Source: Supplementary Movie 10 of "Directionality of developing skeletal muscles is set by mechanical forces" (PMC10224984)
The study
The authors film live zebrafish embryos to ask how cartilage and facial muscle cells interact during development, and compare normal embryos with ones whose cartilage is reduced.

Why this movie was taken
To follow muscle-lineage cells and their nuclei in the head. It is probably an unperturbed embryo; no treatment is labelled. Red, labelled tbx1:Cre, marks cells of the tbx1 lineage, which includes facial muscle precursors but also blood vessels and heart. Green, labelled NLS-YFP, is a nucleus-targeted YFP. Cartilage has no label of its own in the frames. Single panel, live light-sheet imaging of an anaesthetised embryo in agarose. The printed label reads 48h - 72h, taken as hours after fertilisation; there is no running clock, frame interval or scale bar. A white arrow marks a cell group in the first frame; its meaning is not stated, and the muscle is not named in the frames.

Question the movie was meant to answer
What do the labelled cells and their nuclei look like over this period, and does this differ with position or time?

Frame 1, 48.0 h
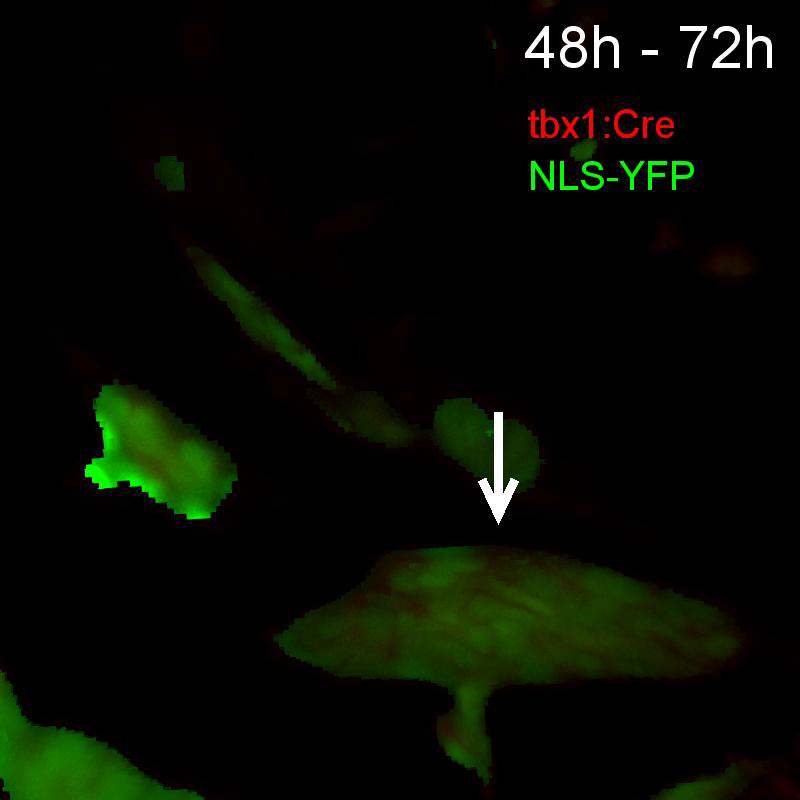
The system is the head musculature of a zebrafish embryo at about two days. In zebrafish, these muscles arise from cranial mesoderm, much of it with a tbx1 history. Myoblasts align, fuse into multinucleated fibres and attach through tendons to cartilage made mostly by neural crest, building the jaw and gill-arch apparatus that starts moving around day three. Cartilage is unlabelled here, so its influence can only be inferred. The movie will test whether the nuclei and their host cells change shape, number or arrangement over the next day, and whether this depends on position.

At 48 h, the arrowed group already looks like a young muscle: it is a broad spindle tapering at both ends, with faint streaks along its long axis that probably reflect aligned, elongating cells. It is probably the adductor mandibulae, the jaw-closing muscle: a companion recording from the same study labels a very similar spindle lying over the palatoquadrate cartilage. That muscle begins making myosin at about 53 h [PMC2270811], so mature fibres are unlikely yet. A short stalk leaves one side, perhaps a separate slip of cells. Neighbouring groups differ: one forms a slender cord, another a compact, strongly YFP-positive cluster, and others are rounded. Without a muscle-specific marker, some could be vessel. NLS-YFP fills the groups diffusely, with only a few brighter patches that may be nuclei, and the tbx1-lineage signal is weak. The sharp, stepped outlines suggest masking, so they may not be true tissue borders.

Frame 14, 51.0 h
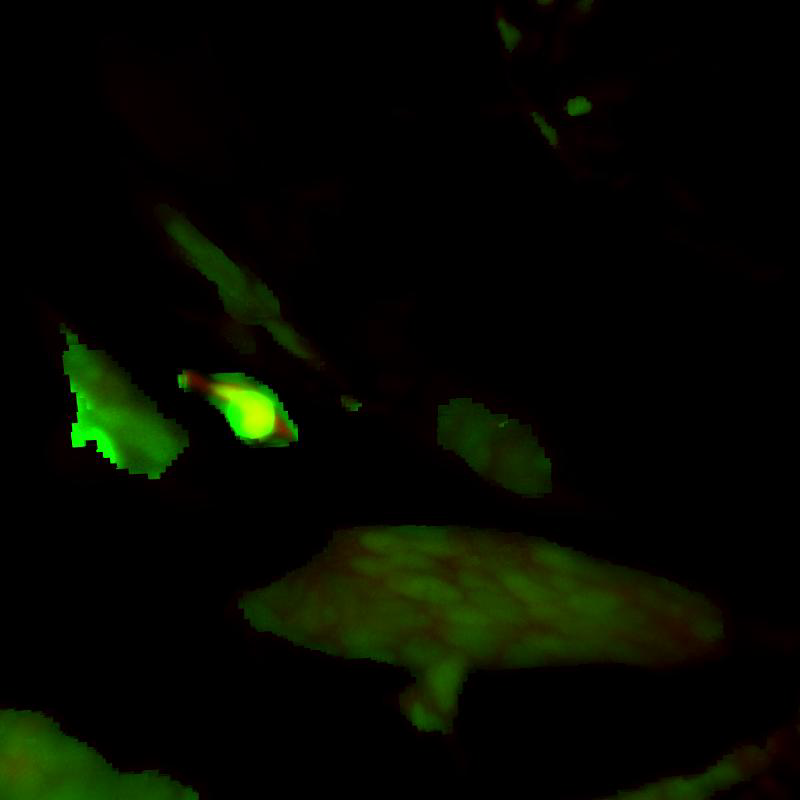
The arrowed muscle now shows its nuclear layout: many oval NLS-YFP nuclei lie roughly along its long axis and crowd its middle, with tbx1-lineage signal in the gaps between them and toward one tapered end. This fits elongated myoblasts or young fibres packed side by side, though without visible cell borders fusion cannot be judged. Little real time separates this view from the first: the opening image is held unchanged up to the label 50.3 h, so only the last three time steps, probably about 45 minutes, are informative and the embryo is probably nearer 49 h old. Over those steps the muscle gains about 5% in apparent length and tilts by 2-3°, small enough to come from a shifting view. The nuclei sharpen in the first new image as all the groups shift, so a change of position or optical plane explains this better than nuclear maturation; the diffuse YFP noted earlier was probably partly blurred nuclei.

A strongly labelled cell overlies the muscle at 50.7 h and is gone by 51.0 h, when another appears beside the compact cluster. Its rounded, YFP-rich body, probably the nucleus, sits between two tapered tbx1-lineage extensions. It could be a young muscle cell or an endothelial cell, and it more likely entered the imaged plane than switched on its reporters so fast.

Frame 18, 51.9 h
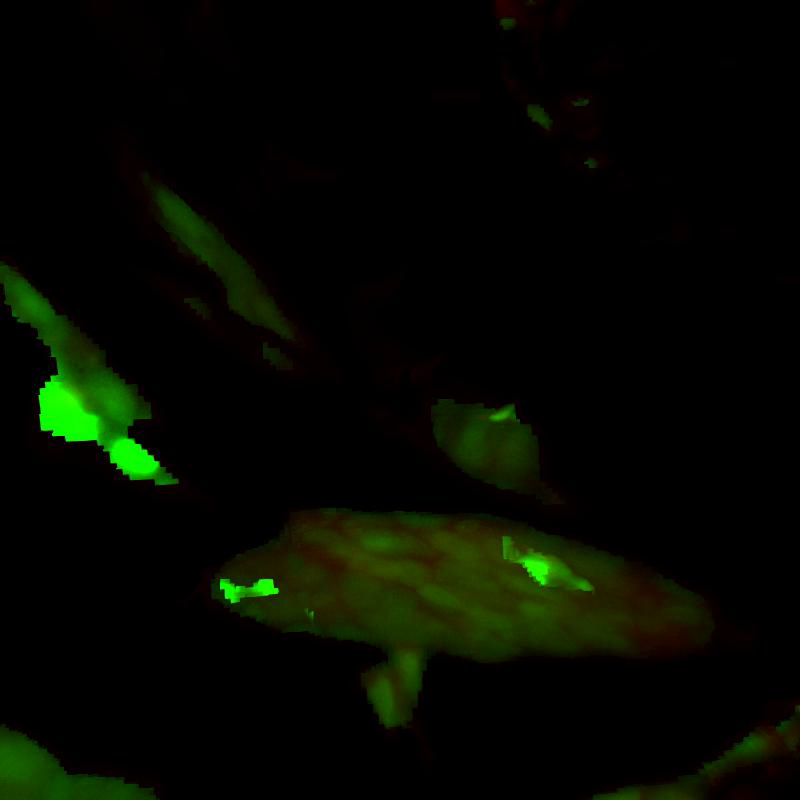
The arrowed muscle keeps its internal order while its outline begins to change. The end nearer the slender cord, pointed at 51.0 h, has become broad and rounded by 51.4 h and stays so, while the far end keeps its taper. The whole muscle also tilts by another 3-4°. Cells filling out that end could do this, as could deeper tissue coming into view, since the field is drifting. Length rises by only a few percent, and the oval nuclei stay packed lengthwise with tbx1-lineage signal between them.

The fast changes come from the strongly labelled cells. The one beside the compact cluster shows two YFP-rich bodies a quarter of an hour later, then is gone; similar cells appear briefly elsewhere. This argues against the settled muscle or vessel cell I suggested at 51.0 h. They may be motile cells, perhaps leukocytes, or superficial cells that masking removes only intermittently. The two bodies could be overlapping nuclei, so division is not shown.

By 51.9 h, jagged bright patches overlie the muscle, more likely cells above it than nuclei switching on YFP. The compact cluster now looks drawn out, with a longer tapered end and two intensely YFP-positive bodies along its edge. Some elongation is possible, but newly exposed tissue and neighbouring cells could produce the same shape.

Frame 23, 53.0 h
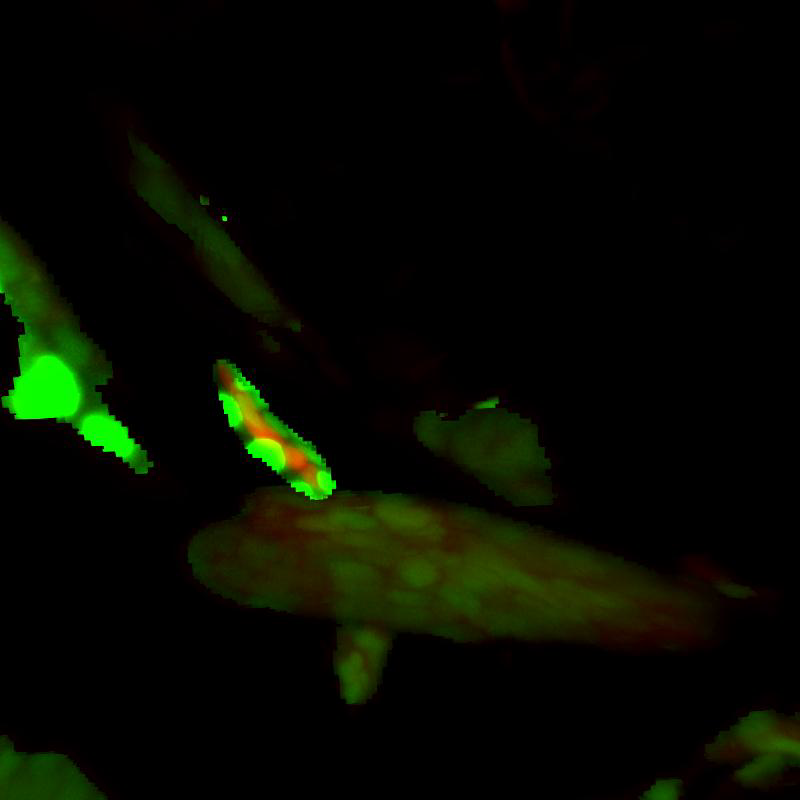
The arrowed muscle keeps its nuclei in a lengthwise array while its outline lengthens slightly. One end stays nearly fixed as the blunt end moves outward, a gain of about 5% built up over the hour, with little change in width. Fibre growth could contribute, but so could a shifting optical section, since the whole field drifts the same way. Several mid-muscle nuclei now look larger and rounder, which could also reflect a new depth. The jagged patches are gone at 52.3 h, but another crosses mid-muscle at 52.6 h only, as expected if they are pieces of something lying above the muscle.

The transient labelled object is now clearer: several YFP-rich bodies flank a shared tbx1-lineage core. It appears at scattered positions, jumping back and forth, mostly along one diagonal and in a similar orientation. This weakens my motile-leukocyte idea at 51.9 h; parts of an intermittently exposed vessel or multinucleated fibre fit better, though neither is proven. The two intense bodies beside the compact cluster persist throughout, so they are probably resident nuclei or cells.

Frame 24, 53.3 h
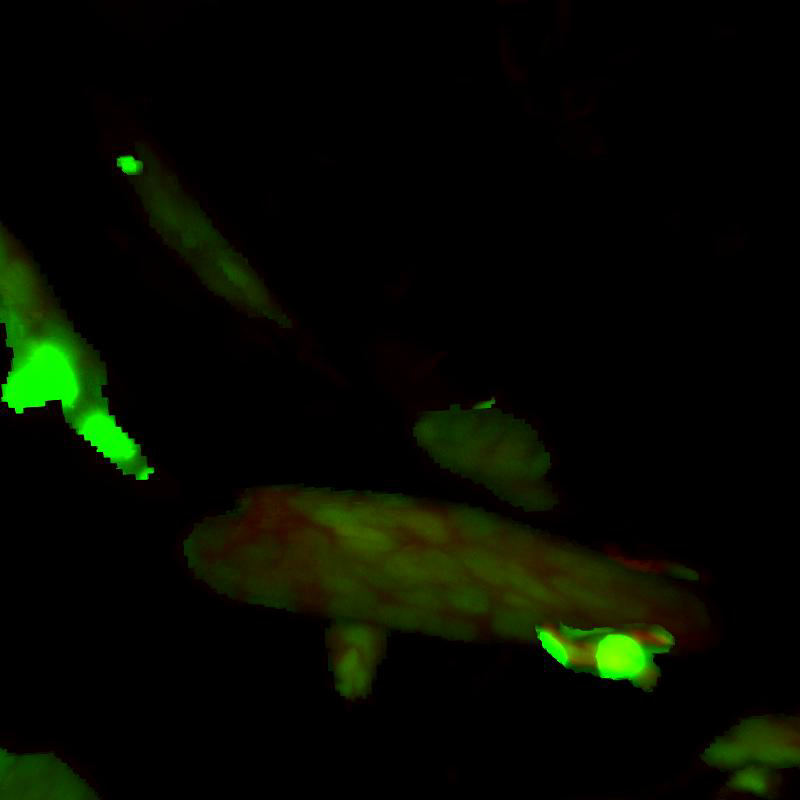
The arrowed muscle keeps its architecture, with the same length and width and no further extension in this short interval. Its mid-muscle nuclei, which looked large and round at 53.0 h, now appear as narrower ovals packed lengthwise, with tbx1-lineage signal outlining them. Such a broad switch is too quick for growth, so a different depth through a layered stack of myoblasts or fibres is more likely, and the rounding at 53.0 h was probably not a lasting shape change. The slender cord also shows an elongated nucleus near one end, consistent with a thin muscle.

The strongly labelled structure beside the muscle is gone, and another lies along the edge near the tapered end: a large round YFP-rich body and a smaller one, with tbx1-lineage signal between and around them. Its different shape and orientation weaken the single-vessel or single-fibre idea; separate superficial cells exposed intermittently fit better, though migration is not excluded.

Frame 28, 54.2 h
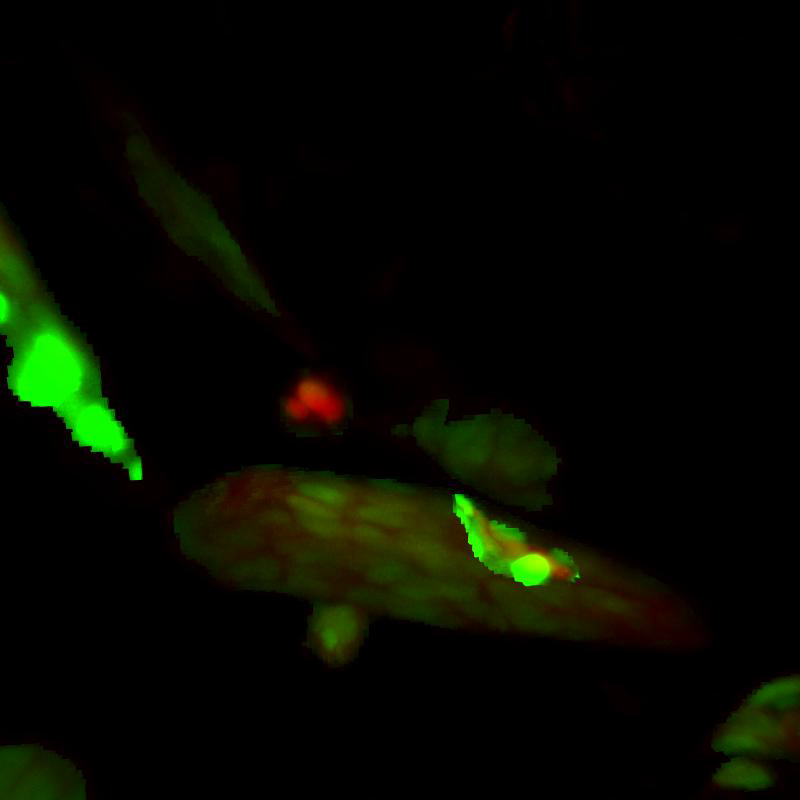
The arrowed muscle is holding its architecture through this hour, its length changing by only about 2%, but the small gains are adding up: it is now about 15% longer than at 48 h and its axis has turned by roughly 12°. The slender cord has turned in the same direction by less, so part of this may be a changing view of the head. Oval nuclei still lie lengthwise and crowd its middle, while the tapered end shows mostly tbx1-lineage signal and few distinct nuclei. This would fit aligned cells with nuclei kept away from their tips, though depth could contribute. The side stalk progressively shortens into a rounded knob around one brighter YFP nucleus; retraction, tilting or masking could each explain this.

The strongly labelled structures now look more like individual cells. One beside the slender cord at 53.7 h has a single YFP-rich nucleus between two tbx1-lineage extensions. Another, at the muscle's edge by 53.9 h, has a similar nucleus that lies a short distance farther along a quarter-hour later as its extensions change shape. That favours a motile cell over the vessel or multinucleated fibre I preferred at 53.0 h, but its identity remains open. A lobed, tbx1-lineage-positive, YFP-poor body appears only at 54.2 h; it may be a rounded cell or fragment.

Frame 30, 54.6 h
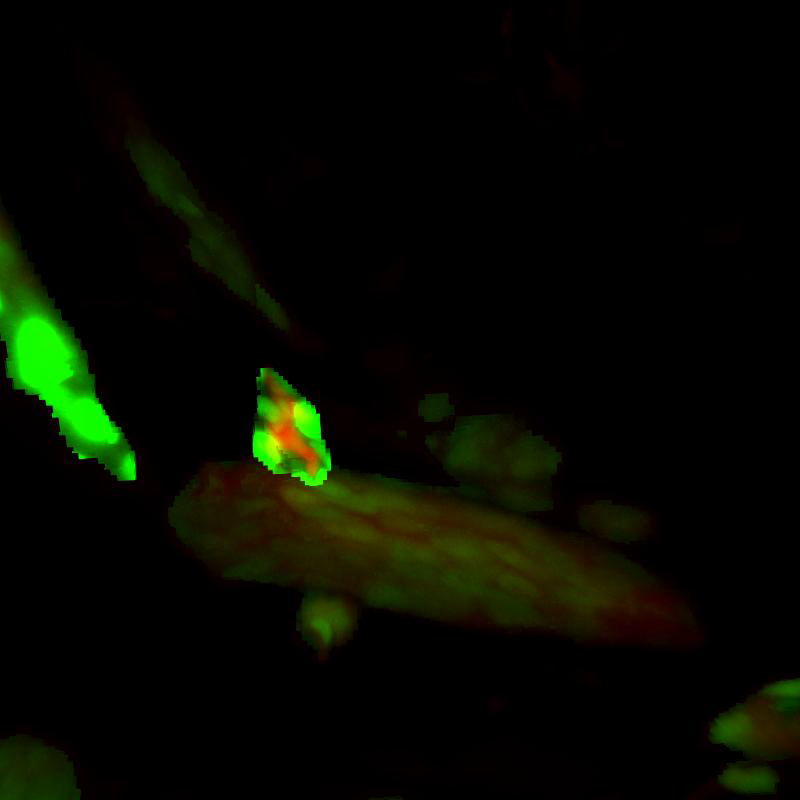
The arrowed muscle is keeping its fibre-like organisation: its length is essentially unchanged, and slender oval nuclei still lie lengthwise through its middle. Thin streaks of tbx1-lineage signal now run more clearly between them toward the tapered end, as expected if nuclei sit among aligned, elongated cells, though a slightly different depth could also reveal this.

The side knob stays compact after its earlier shortening. Its bright YFP nucleus now looks curved, with a short tbx1-lineage tail pointing away from the muscle. It may be a single cell with a bent nucleus and a process, or a slip of cells seen nearly end-on.

The single-nucleus cell and the lobed body are both gone by 54.4 h. At 54.6 h a structure with at least two YFP-rich bodies around a shared tbx1-lineage core appears near the blunt end, close to where the lobed body lay. It resembles the 53.0 h structure, so my single motile cell reading cannot cover all these objects; small cell clusters or vessel segments entering view remain possible.

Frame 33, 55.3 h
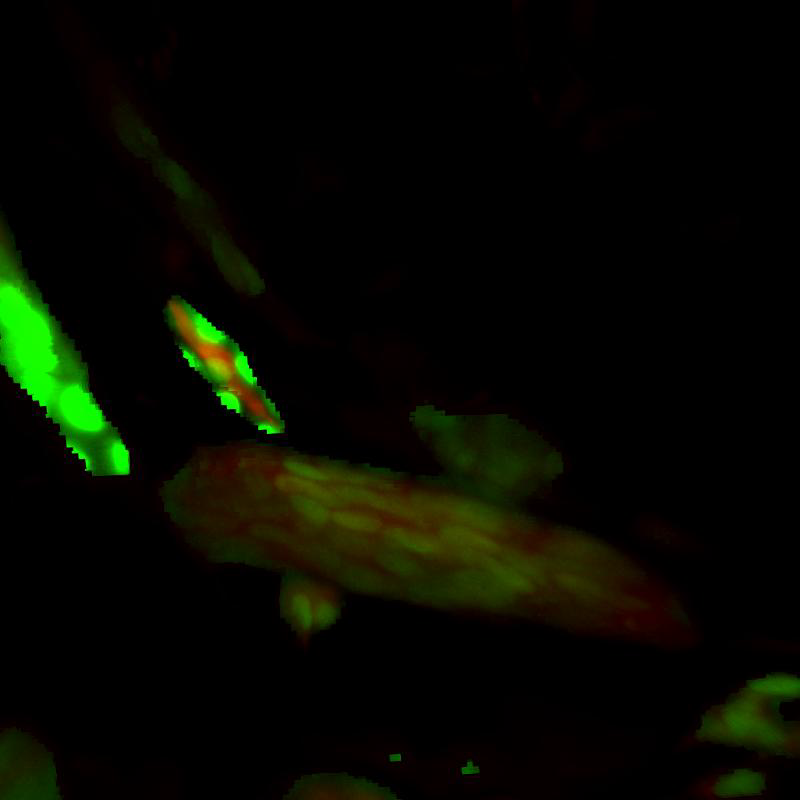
The arrowed muscle keeps its size and its lengthwise order, so the 40 minutes bring no measurable growth. Its oval nuclei now separate more clearly into staggered rows through the middle, with tbx1-lineage signal running between them, while both ends show few distinct nuclei. That spacing fits overlapping elongated cells or young fibres with nuclei held away from their ends, though the extra clarity probably comes from depth.

The side knob, where I read one curved nucleus at 54.6 h, now shows two YFP-positive bodies side by side. Two adjacent nuclei coming into view is the simpler reading; no division is seen.

The structure at the blunt end is gone by 54.9 h. At 55.3 h a slender spindle appears nearby, roughly parallel to the cord, with several YFP-rich bodies flanking a continuous tbx1-lineage core. This favours a multinucleated fibre, a small bundle or a vessel segment over a single motile cell, but its sudden appearance suggests intermittent exposure rather than new assembly.

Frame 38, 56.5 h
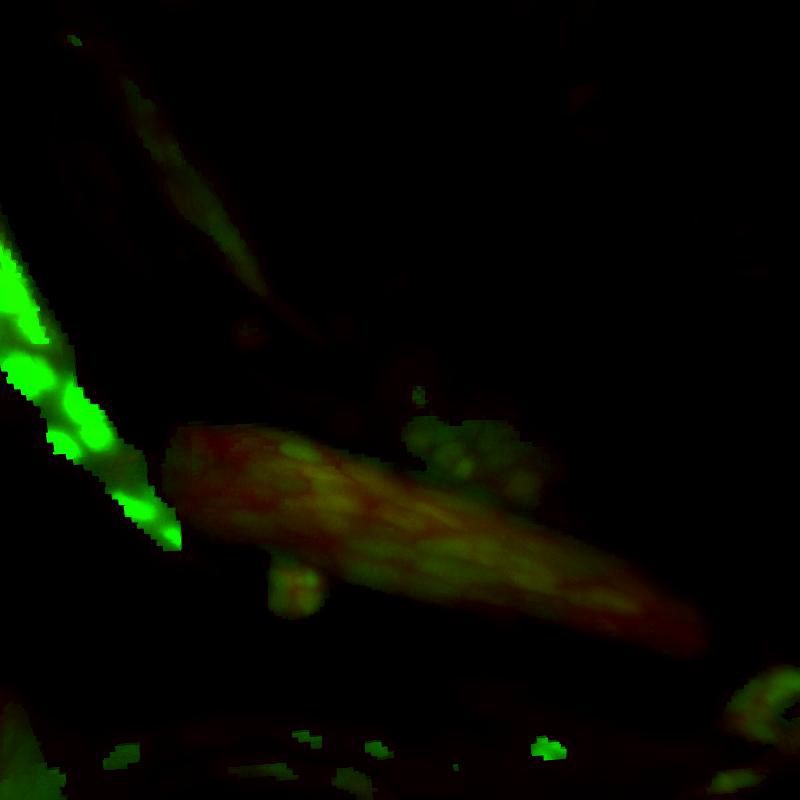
The arrowed muscle is lengthening and turning together: over 1.2 hours it gains about 5% in apparent length and its axis swings by about 4°, continuing the same trend since 48 h, and it looks slightly slimmer. A bundle that gets longer and thinner would fit elongating or rearranging cells, although a changing viewing angle could contribute. Its nuclei keep their lengthwise order. A slender nucleus now shows close to its tapered end, so my suggestion that nuclei stay away from the tips was too strong. In contrast, the adjoining rounded group resolves into round nuclei, perhaps less elongated cells or nuclei seen end-on. The side knob loses its short tail.

The strongly YFP-positive group beside the muscle's blunt end now looks like a strap of cells, with separate oval nuclei in one or two rows. Its tip seems to lengthen by about a sixth of the arrowed muscle's length, but the addition appears at 56.2 h as a nearly detached piece and by 56.5 h is continuous and contains nuclei. Existing tissue being exposed by position or masking is likelier than growth.

Strongly labelled objects at scattered sites vanish by 56.0 h. One near the tapered end leaves a faint tbx1-lineage spot at 55.8 h, supporting intermittent exposure.

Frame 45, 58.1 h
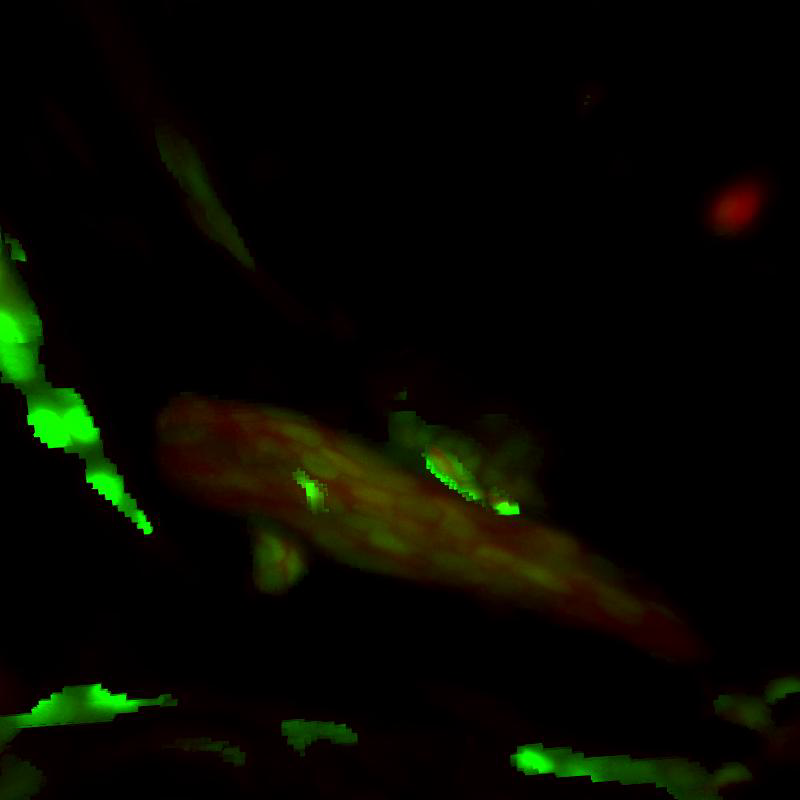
The arrowed muscle keeps growing longer and slimmer as it turns: it gains another 3% in length and about 4° in angle, making it roughly a quarter longer than at 48 h, while its mid-length and far end narrow. The direction has been the same in nearly every interval, so this is a trend rather than fluctuation, although tilt in depth could still contribute. Its oval nuclei stay lengthwise, so its organisation is stable.

The strongly YFP-positive strap keeps its tip throughout, so the piece exposed at 56.2 h is a lasting part of it. The tip narrows into a taper, with nuclei nearly in single file, while two nuclei sit side by side behind it. This resembles the end of a developing muscle, where elongated cells converge toward a probable attachment, but tilting or masking could also slim it. The tip also draws slightly away from the arrowed muscle.

Beyond the muscle's knob-bearing side, scattered YFP patches give way by 57.6 h to longer strips, one with a bright nucleus-like body at its end, perhaps a muscle or vessel entering view. A two-lobed YFP-rich object overlies the muscle only at 57.6 h, and smaller jagged patches lie over the muscle and rounded group at 58.1 h. At 57.8 and 58.1 h, YFP-poor tbx1-lineage bodies appear at widely separated sites, possibly different passing cells.

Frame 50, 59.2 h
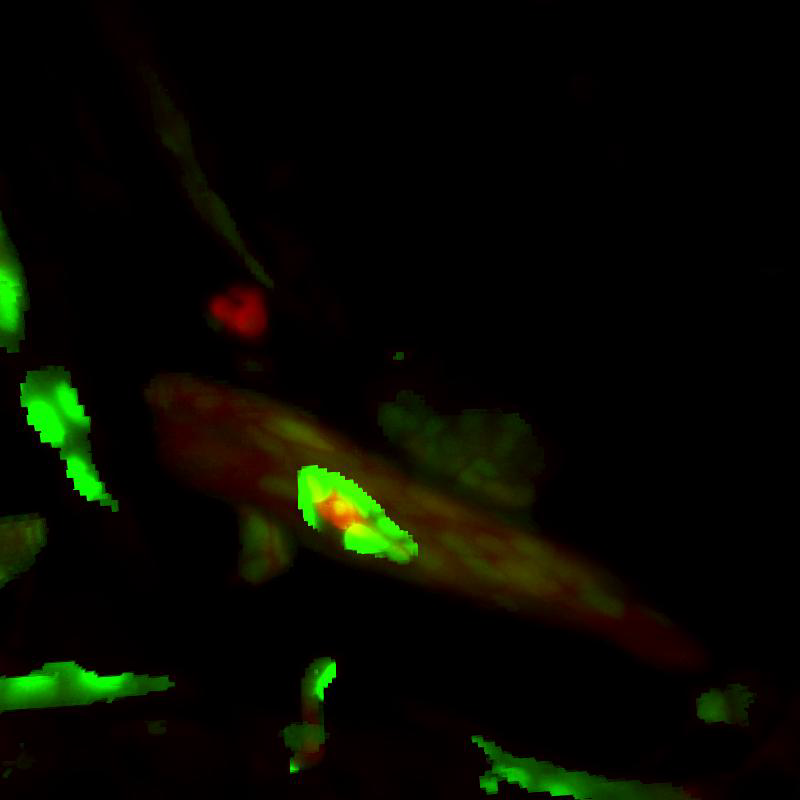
The resident muscle keeps its architecture while labelled cells beside and over it change far faster. The arrowed muscle continues its slow change, gaining about another 4-5% in length and 2-3° in angle in an hour, with slender nuclei still lengthwise and fewest at its blunt and tapered ends. The YFP-positive strap keeps its paired nuclei behind a narrow tip, supporting a stable multicellular structure; the gap opening in it is probably masking. By 59.0 h the slender cord shows two thin swellings joined by a narrow waist, perhaps two elongated cells end to end, although a new depth could reveal this.

Beside the cord, a YFP-poor tbx1-lineage body is faint at 58.7 h, teardrop-shaped at 59.0 h and compact and lobed at 59.2 h, lying successively nearer the arrowed muscle. That sequence would fit one migrating cell rounding up, but different cells entering view remain possible. A YFP-rich object over the muscle goes from one rounded body to a larger, elongated form around a tbx1-lineage core between 59.0 and 59.2 h, too abruptly for growth; a cell or cluster newly entering view is likelier.

